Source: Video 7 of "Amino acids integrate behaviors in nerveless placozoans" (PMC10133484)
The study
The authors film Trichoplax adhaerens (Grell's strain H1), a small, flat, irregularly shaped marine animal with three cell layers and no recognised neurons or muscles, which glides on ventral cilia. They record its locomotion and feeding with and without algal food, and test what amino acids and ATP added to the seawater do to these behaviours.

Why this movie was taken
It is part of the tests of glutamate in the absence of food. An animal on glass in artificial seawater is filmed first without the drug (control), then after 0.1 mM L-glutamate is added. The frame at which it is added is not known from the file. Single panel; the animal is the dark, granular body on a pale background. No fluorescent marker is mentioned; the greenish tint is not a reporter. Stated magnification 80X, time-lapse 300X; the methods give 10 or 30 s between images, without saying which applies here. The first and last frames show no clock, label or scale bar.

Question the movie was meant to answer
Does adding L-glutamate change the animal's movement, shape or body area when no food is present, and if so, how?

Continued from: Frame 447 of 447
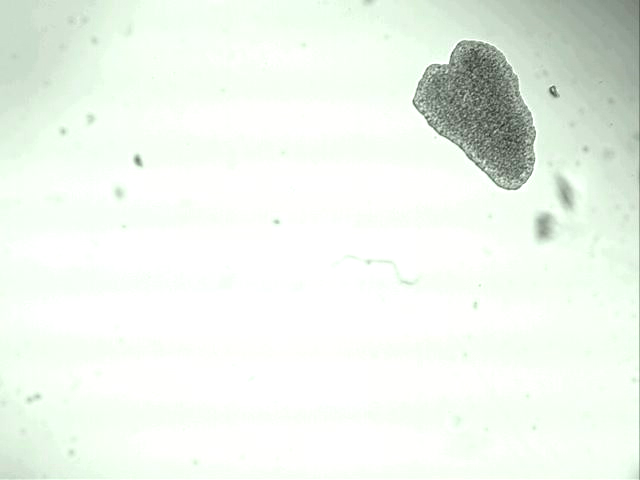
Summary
*Trichoplax* moves as a flexible sheet: ventral cilia carry it, while contractile epithelium and perhaps fibre cells probably set its tension. Cilia and single cells are not resolved here. Untreated, the animal glides almost without pause for about 166 frames, turning and folding while its footprint stays within about a tenth of its average. From about frame 168 it stops, spreads to just over twice that footprint (peak near 181) and regathers without visible food. The "L-Glu added" caption starts at frame 212, with a new stretch of recording. For some 25 frames the animal keeps gliding and bending, with brief modest spreading. It then goes through four stop-and-spread cycles, peaking near frames 258, 290, 325 and 364, at about 1.7, 2.4, 2.7 and 2.6 times its untreated gliding size, with short glides between the first three and the next. The last spread includes a brief partial gathering at 365–367. From about 394 it travels again, folds to its original size by 420, buckles further, then unfolds and glides by 447. Most large jumps (30, 31, 81, 140, 168, 394 and 421) are recentrings of the dish, since dish-bound particles move with the animal; 155 is probably another and 212 a break in recording. A companion feeding movie with the same stated 300X speed has a legend giving 42 minutes for 254 frames, about 10 s per frame. If that holds here, the captioned part lasts about 40 minutes and the cycles recur every 5–7 minutes, close to the six feeding cycles in 42 minutes stated for that movie.

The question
The movie answers this partly. Glutamate causes no immediate arrest (212–237), damage or permanent contraction. Afterwards the animal alternates pausing and flattening with short glides. It is nearly motionless in about 40% of captioned frames, against about 1% of the first 166 untreated frames, though also in about half of the frames around the one untreated episode. It is strongly spread (half as large again as its usual footprint, or more) in about 160 of 236 captioned frames, against 23 of 211 before. When it does glide it is not slower than before. This fits a food-like signal that switches on reversible feeding-like cycles. The untreated episode, starting some 45 frames before the caption, the single animal and the lack of a vehicle control or washout still prevent firm attribution: the cycles could have been starting anyway.

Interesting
The animal flattened and recovered without added glutamate or visible food. In other work animals without food rarely pause (PMC4558020), but spontaneous pauses with spreading edges occur, without lipophil secretion or churning (PMC5612019). Glutamate may make such a programme repeat. Several ionotropic glutamate-receptor transcripts are enriched in placozoan lipophil cells, which suggests food sensing (PMC12226733); that link is a guess here. I am confident of the spreading, not its cause. Filming many animals on cleaned glass with vehicle and glutamate additions and automated area tracking would test it.

Around frames 365–367 the spread sheet darkened and lost about a fifth of its footprint in three frames, then reopened without gliding. Tension may rise separately from ciliary drive. I am confident of the event, unsure of its cause; imaging ciliary beat together with upper-surface cell area would show whether they uncouple.

Around frame 383 teeth along the broad end stayed fixed while other flanks withdrew, then vanished by 393. They could be local adhesions that resist epithelial tension; I am moderately unsure, since opposing ciliary pull could do the same. Interference reflection or traction-force imaging would distinguish these.

Between 421 and 447 opposing folds nearly met and both halves rounded up, yet the animal stayed whole. Regional ciliary fields may pull apart, as in fission elsewhere, before coordination returns. I am confident of the folding, not the mechanism. High-speed imaging of ciliary beat and labelled cell tracking could show whether ciliary pull or contraction comes first.

